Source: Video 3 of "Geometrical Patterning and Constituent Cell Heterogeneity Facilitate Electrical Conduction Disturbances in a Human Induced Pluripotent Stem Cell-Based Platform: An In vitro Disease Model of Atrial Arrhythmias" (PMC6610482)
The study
The authors grow flat layers of atrial-like heart muscle cells, made from human induced pluripotent stem cells (line 201B7) with all-trans retinoic acid, in moulded shapes imitating the junction of a pulmonary vein with the left atrium. They pace the layers and image electrical activity.

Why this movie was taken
It belongs to a series on one narrow-isthmus preparation of these cells alone, without added fibroblasts, at different pacing rates; this one should be constant 5 Hz. A strand 1 to 2 mm wide enters from the left and opens into a wide circular area on the right. The electrode is to the left, outside the field. Grey is the camera view of the cell layer; colour is presumably the processed signal of the voltage dye FluoVolt (colour scale not stated). Blebbistatin stops contraction. Field about 5.8 by 4.8 mm; recorded at 5 or 10 ms per frame, playback timing not stated.

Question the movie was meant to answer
How does the electrical signal behave across the field during pacing at this rate?

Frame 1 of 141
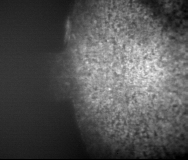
The preparation is a sheet of atrial-like cardiomyocytes that narrows into a strand, mimicking the sleeve of muscle where a pulmonary vein joins the left atrium. In such a sheet, each depolarised cell normally passes current through gap junctions to its neighbours, which fire once their sodium channels open, so an action potential spreads as a wave. Where the strand opens into the wide area, a few cells must supply current to many resting ones. This source-sink mismatch can slow, bend or block the wavefront. Pacing at presumably 5 Hz leaves only 200 ms per cycle, so cells that recover slowly may still be refractory when the next stimulus arrives. The experiment therefore asks whether each beat crosses the mouth of the strand, and by what path.

At this moment no processed voltage signal appears anywhere, so no wave is evident; the sheet is probably between activations, although the overlay may simply not have begun. The wide area holds a continuous, mottled cell layer with no obvious gap facing the strand. The strand itself is faint, which could mean fewer cells, less dye or weaker illumination there, so its dimness says nothing about its excitability.

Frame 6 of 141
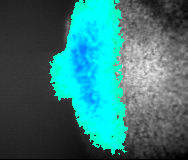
A wave of depolarisation has crossed the strand's mouth and is spreading through the wide area, so this beat was not blocked by the source-sink mismatch there. The processed voltage signal, absent at first, appears as a patch at and just inside the mouth, then in one frame spreads along both flanks of the wall and about 0.8 mm deeper into the sheet. The strongest change lies just inside the mouth, where cells presumably fired earliest; cells further ahead have yet to be recruited.

The leading edge is nearly straight rather than a semicircle centred on the mouth, so cells along the wall are recruited at least as readily as those straight ahead. If one movie frame is 5 to 10 ms, the forward speed is roughly 8 to 16 cm/s, though filtering may distort it. The visible strand lights up after the mouth, which would suggest backward spread, but its weak fluorescence could simply delay detection, so it does not show where the beat began.

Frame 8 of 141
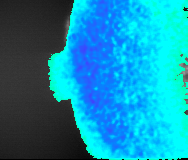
The depolarising wave has swept almost the whole visible wide area, so the cells beyond the strand were excitable and relayed this beat without block. The front advances about 0.8 mm in the first frame step and at least 1.2 mm in the next, nominally 8 to 16 and then 12 to 24 cm/s at 5 to 10 ms per frame. Once the wave has broadened, each firing cell has fewer resting neighbours to charge, so this speeding up would fit relief from the source-sink load at the mouth, although filtering or a display threshold could also produce it.

The last unactivated cells lie mainly near the midline at the far side, so the flanks reach there slightly ahead of the centre, which a wave radiating evenly from the mouth would not predict. Unequal coupling or excitability, or detection differences, could explain this. Behind the front, the voltage signal is still strengthening, with no repolarisation visible, so depolarised tissue spans most of the sheet.

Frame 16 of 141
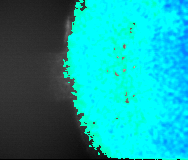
The sheet has finished activating and is now repolarising. The last far-side cells joined within about one frame, so the beat reached every part of the visible wide area. The voltage signal then peaked on the far side while it was already falling near the mouth. It fades over several frames, far slower than its rise, as expected when calcium channels inactivate and potassium currents restore the resting potential.

Recovery broadly follows activation order, with the far side still the most depolarised. However, the strand and scattered spots 1 to 2 mm inside the mouth drop out before the cells just inside the mouth. Both gave weaker signals earlier, so they may simply cross the display threshold sooner rather than having shorter action potentials.

Signal at these sites lasts about 8 to 10 frames, nominally 40 to 100 ms. If so, cells would have time to regain excitability within a 200 ms cycle. No second front or re-entry appears.

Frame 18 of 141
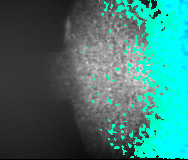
The cells nearest the strand are now repolarising almost together, while the far side remains depolarised. The signal first breaks up 1 to 2 mm inside the mouth and retreats from the wall, then one frame later it is lost across nearly the whole first 2.5 mm of the wide area. Recovery this abrupt probably reflects well-matched cells passing the display threshold together, with gap-junction current evening out their voltages, rather than a propagating wave of repolarisation.

The recovery boundary bulges deepest along the midline, whereas activation reached the far side slightly later there than along the flanks. Midline cells may therefore have briefer action potentials, although smaller processed signals would give the same pattern. Dim fluorescence alone cannot explain it, because the centre is among the brightest tissue.

The side facing the strand thus recovers first, a sequence that should let the next beat enter. No new activation appears yet.

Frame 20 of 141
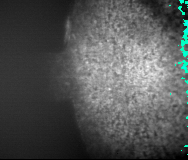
The sheet has almost finished repolarising, and only a thin fringe of cells at the far edge of the visible wide area still holds a voltage signal. The recovery boundary moves away from the strand by roughly 0.6 to 0.8 mm in the first frame step and at least 0.5 mm in the next, when it reaches the edge of view along much of its length. Far-side cells therefore recover a few frames after those near the mouth, about as late as they were activated. Each region's signal lasts roughly 11 to 13 frames, so action potential duration is probably fairly uniform across the sheet, which in other cardiac tissue leaves little foothold for re-entry.

The last signal persists mainly from one flank to near the midline. The midline lead seen earlier has thus not continued to the far side, weakening my suggestion that midline cells have generally briefer action potentials.

No new wave has entered the mouth. Falling below the display threshold suggests near-rest voltage, but does not prove that sodium channels have fully recovered.

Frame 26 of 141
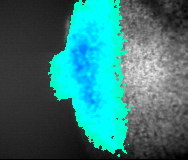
The sheet has recovered its excitability, and a second action potential has crossed the strand's mouth, so the source-sink mismatch again fails to block conduction. All visible signal is gone by frame 21. At frame 25 a patch of depolarised cells lies at and just inside the mouth, and one frame later depolarisation spans both flanks and reaches about 0.8 mm deeper.

This closely repeats the first beat's pattern 20 frames earlier. If pacing is 5 Hz and captures every stimulus, one frame is 10 ms, which puts forward speed near the mouth at about 8 cm/s. The 11 to 13 frames for which signal lasts then become roughly 110 to 130 ms, leaving perhaps 70 to 90 ms for sodium channels to recover.

The front is again nearly straight, and the strand again registers after the mouth, suggesting stable tissue or detection differences rather than chance. The far side has yet to be recruited.

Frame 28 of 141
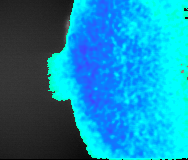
The second action potential has now been relayed across almost the whole wide area, so recovery time between beats was enough for cells well beyond the mouth too. The midline front advances about 0.9 mm in the first frame step and at least 1.1 mm in the next, or roughly 9 and then at least 11 cm/s if a frame is 10 ms. The acceleration away from the mouth therefore recurs, still consistent with a falling source-sink load.

The midline lags less than on the first beat: it trails only one flank clearly, and the last inactive spots at the far edge, at the midline and on one dimly fluorescent flank, are small. At the same phase 20 frames earlier, the midline front was about 0.13 mm further back and a distinct patch at its far end was still inactive. The second beat thus runs slightly faster through the midline, perhaps by a millisecond or two. A little more sodium-channel recovery there would do this, but two beats cannot separate it from chance.

Behind the front, each region's signal builds over two or three frames. Partly inactivated sodium channels in immature cells could slow the upstroke, but temporal filtering would look the same.

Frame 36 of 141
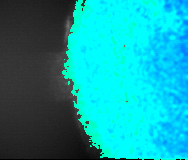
The second beat has finished activating the visible sheet and is now repolarising. The last far-side cells joined by frame 29, so none of this area was blocked, and the voltage signal peaked there around frame 30 while already declining near the mouth. If the processed signal tracks voltage, it falls quickly for about two frames after its peak, lingers on a shoulder (frames 30 to 33 near the mouth, 33 to 35 on the far side), then falls faster. This shape would fit early repolarisation followed by a short plateau, with calcium current at first opposing potassium current, then shutting off so that potassium current dominates.

The strand, which registered after the mouth, is also lost before it, its signal retreating toward the mouth. A small signal would cross a fixed threshold late on the way up and early on the way down, so this favours weak detection over backward spread. Likewise, the band 1 to 2 mm inside the mouth is weaker through most of the decline, and its first dropouts appear there, which does not require briefer action potentials.

The pattern resembles the first beat 20 frames earlier, but fewer sites have dropped out at this phase, so this beat may be lasting slightly longer.

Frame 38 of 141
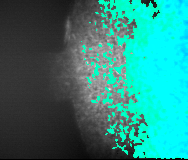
The cells facing the strand are now completing repolarisation of the second beat, while those on the far side remain depolarised. The signal first draws back from the wall, with scattered dropouts about 1.5 mm inside the mouth. One frame later it breaks up across roughly the first 1.7 mm, leaving islands. These are probably cells close to the display threshold, where noise decides which drop out, rather than separate long-lasting action potentials.

Cells just inside the mouth hold signal for about 12 to 13 frames, as on the first beat. Deeper in, the two beats differ: 20 frames earlier nearly the first 2.5 mm had cleared. Along the midline, recovery now comes nearly one frame later 1 to 2 mm inside the mouth and about one frame later 2 to 3 mm inside. Activation there was not later on this beat, so the action potential itself is probably longer, nominally by about 10 ms. Two beats cannot show whether durations alternate.

Midline tissue does not lead this time: continuous signal begins closer to the mouth there than along the flanks. The extra duration is thus concentrated along the midline. No third wave has entered yet.

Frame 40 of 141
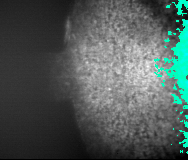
The second action potential is ending across nearly the whole sheet, and only far-side cells remain depolarised, with their voltage signal now weak. The islands near the mouth vanish within one frame, as expected for cells hovering at the display threshold. Solid signal along the midline retreats from the strand by about 0.5 mm in that step, and the whole boundary by another 0.8 to 1 mm in the next, leaving an uneven fringe at the far edge.

Midline cells now stay depolarised longer than those on the flanks, whose boundary lies closer to the far edge. Later activation does not account for this, because on this beat the far midline was recruited almost with the flanks. Its signal lasts about 12.5 frames against 12.1 to 12.2 on the flanks, whereas on the first beat it was no longer than theirs. Its brightness cannot explain a change between beats either, so midline action potentials have probably lengthened more than those on the flanks.

The fringe is broader than 20 frames earlier, consistent with a longer second beat, but a pair of beats does not demonstrate alternans. No third wave has entered.

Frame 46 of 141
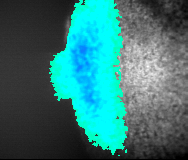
The sheet has recovered again, and a third action potential is entering the wide area, so the mouth still does not block conduction. All visible signal has cleared by frame 41; at frame 45 depolarised cells reappear at and just inside the mouth, 20 frames after the second beat. The longer second beat therefore did not measurably delay this one at the mouth. At a nominal 10 ms per frame, cells near the mouth had roughly 70 to 80 ms below threshold, evidently enough for sodium channels to support another wave.

In the next frame the front moves about 0.8 mm forward, but at least 1.1 mm along one flank. Faster spread along the wall would help explain the nearly straight front. Cells bordering the wall may have fewer neighbours to charge, or coupling may favour that direction, although delayed detection of dim flank cells would exaggerate the difference. The far side is not yet activated. Cells near the mouth differ little between beats, so this early phase cannot show whether the lengthening further in will alternate. Nothing indicates re-entry.

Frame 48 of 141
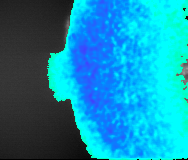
The third action potential has been relayed across nearly the whole wide area, again 20 frames after the previous beat, so recovery between beats remains sufficient for one-to-one conduction in the visible sheet. Along the midline the front advances about 0.8 mm, then about 1.2 mm, nominally 8 and 12 cm/s at 10 ms per frame. It speeds up as before, but after the first of these steps it lies about 0.15 mm behind the second beat at the same phase, matching the first beat instead. Midline cells had longer action potentials on the second beat and so less time to recover, which would slow this one slightly.

One flank runs 0.3 to 0.4 mm ahead of the midline and the other is nearly level with it, but both reach the far edge first. The last sizeable inactive patch is again at the midline's far edge, far larger than on the second beat. Dim fluorescence cannot explain this lag, because midline cells are bright, and a fixed detection difference would not vary between beats. A concave front normally helps cells in its hollow, since current reaches them from both sides. The lag would therefore fit slightly weaker coupling or slower recovery of excitability there, but this remains unproven.

Behind the front, depolarisation is still building, with no repolarisation yet.

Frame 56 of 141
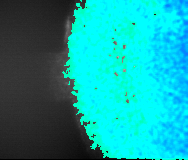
The third beat has now activated every visible part of the wide area and is repolarising, so the visible sheet still responds one-to-one. The last far-side cells join by frame 49, and the voltage signal peaks there around frame 51 while it is already declining near the mouth. After the early fall from its peak, the signal declines slowly until about frame 53 near the mouth and 55 on the far side, then faster, repeating the short plateau-like phase and quicker final repolarisation of the previous beat.

The strand signal starts retreating toward the mouth by frame 51, although cells just inside remain strongly depolarised. In other cardiac tissue, gap-junction current evens out voltage over several hundred micrometres, so such neighbouring cells probably do not differ this much, which again favours weak detection. The same applies to the pinpoint dropouts 1.2 to 2 mm inside the mouth, roughly 0.1 mm or less across: they are unlikely to be isolated recovered cells.

Dropouts are more numerous than on the second beat at this phase and match the first, so recovery seems to be running slightly earlier again. No re-entry is evident.

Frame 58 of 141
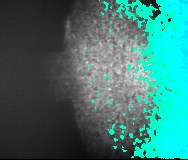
The third beat is now completing repolarisation near the strand while far-side cells remain depolarised, restoring the order that should let the next beat enter. Signal first withdraws from the wall and breaks up most 1 to 2 mm inside the mouth; one frame later roughly the first 2.5 mm along the midline has cleared, apart from small islands. Near-mouth cells therefore hold signal for about 12 frames, nominally 120 ms.

The recovered region is again deeper along the midline, with signal persisting closer to the wall on both flanks. This resembles the first beat, whereas the second had recovered only about 1.3 to 1.7 mm along the midline at the same phase. The midline lead thus comes and goes with the beat: signal 2 to 3 mm inside the mouth lasts about 11 frames on the first and third beats but 12.3 on the second. Cells just inside the mouth hardly change. A long-short alternation in action potential duration, strongest along the midline, would produce this pattern. Threshold noise is an unlikely cause, because the first and third beats agree within about 0.1 frame. Three beats are still few.

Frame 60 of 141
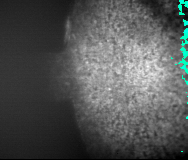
The third action potential is ending throughout the sheet, with only far-edge cells still depolarised, so the tissue nearest the strand has had the longest rest before the next beat. The remaining islands near the mouth vanish in one frame. The recovery boundary then moves away from the strand by about 0.7 mm along the midline, and at least 0.5 mm in the next step. Far-edge cells, activated by about frame 49, have held signal for roughly 11 to 12 frames, much like those near the mouth, so delayed recovery there mostly reflects delayed activation.

One flank breaks into patches and clears about 0.8 mm in a single frame, probably because its cells reach the display threshold together. The fringe spans the other flank and midline, so the midline lead again does not extend to the far edge.

This thin fringe resembles the first beat's and not the second's broader one. Far-midline signal lasted about 11.7 frames on the first and third beats against 12.5 on the second, so the difference between alternate beats is several times larger than that between like ones. Three beats thus fit a slight long-short alternation better than threshold noise. No fourth wave has appeared.

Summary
Atrial-like cardiomyocytes pass depolarising current to their neighbours through gap junctions, so each action potential spreads as a wave. Where the strand opens out, few cells must excite many, which can cause block. Here it does not. Seven waves appear near the mouth, at frames 5, 25, 45, 65, 85, 105 and 125; the notes describe the first three. Each spreads into the wide area (frame 46) and fills its visible part within about four frames. The 20-frame interval, if pacing is 5 Hz with every stimulus captured, gives 10 ms per frame. Forward speed is then about 8 cm/s near the mouth and 11 to 12 cm/s or more farther in.

Depolarisation lasts about 11 to 13 frames, nominally 110 to 130 ms. Recovery begins nearest the strand (frames 18, 38, 58) and reaches the far edge around frames 20, 40 and 60. Cells near the mouth therefore have about 70 to 80 ms below threshold before the next wave. Along the midline, even-numbered beats last about 10 ms longer than odd-numbered ones throughout the movie.

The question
The signal crosses from the mouth region through the whole visible wide area on all seven beats, with no block and no re-entry. Frames 5 to 8, 25 to 29 and 45 to 49 show activation; 16 to 20, 36 to 40 and 56 to 60 show recovery. Conduction is one-to-one between mouth and far side, but repolarisation is not identical from beat to beat: its duration alternates, long and short. The regular interval fits constant pacing, but neither the rate nor capture of every stimulus can be confirmed with the electrode out of view. Weak strand signal also prevents tracking entry through the isthmus.

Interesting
First, action potential duration alternates. Midline signal more than 1 mm inside the mouth lasts about 11.3, 12.3, 11.2, 12.2, 11.0, 12.2 and 11.0 frames on successive beats. The difference peaks at roughly 1.4 frames about 2 to 3 mm inside the mouth and is under 0.2 frame at the mouth. All regions with a clear difference are long on the same beats, so the alternation looks spatially concordant. Long beats follow short ones, and their midline front runs about 0.1 mm ahead, as longer recovery would predict. I am fairly sure of the alternation, because it persists through seven beats and is absent in another recording of the same sheet with a 25-frame interval. Incomplete recovery of ion channels and of calcium release can both drive alternans in other heart cells (PMC8539281); simultaneous calcium and voltage mapping would test which acts here.

Second, flank cells activate as early as those ahead, or earlier, making the front nearly straight (frame 46), and the far midline is last, more so on odd beats. In a further recording of the same sheet, with waves about 15 frames apart, every second wave fails to activate the centre directly and passes around it along both flanks. The midline lag and alternation therefore probably reflect tissue that recovers slowly or is weakly coupled, not detection. Which of these is uncertain; local refractory-period mapping and connexin-43 staining would test it.

Third, conduction seems to speed up away from the mouth, as expected if source-sink load falls. I am moderately sure of the trend, but filtering or thresholding could create it. Comparing wider isthmuses, or reversing the pacing direction, would test it.

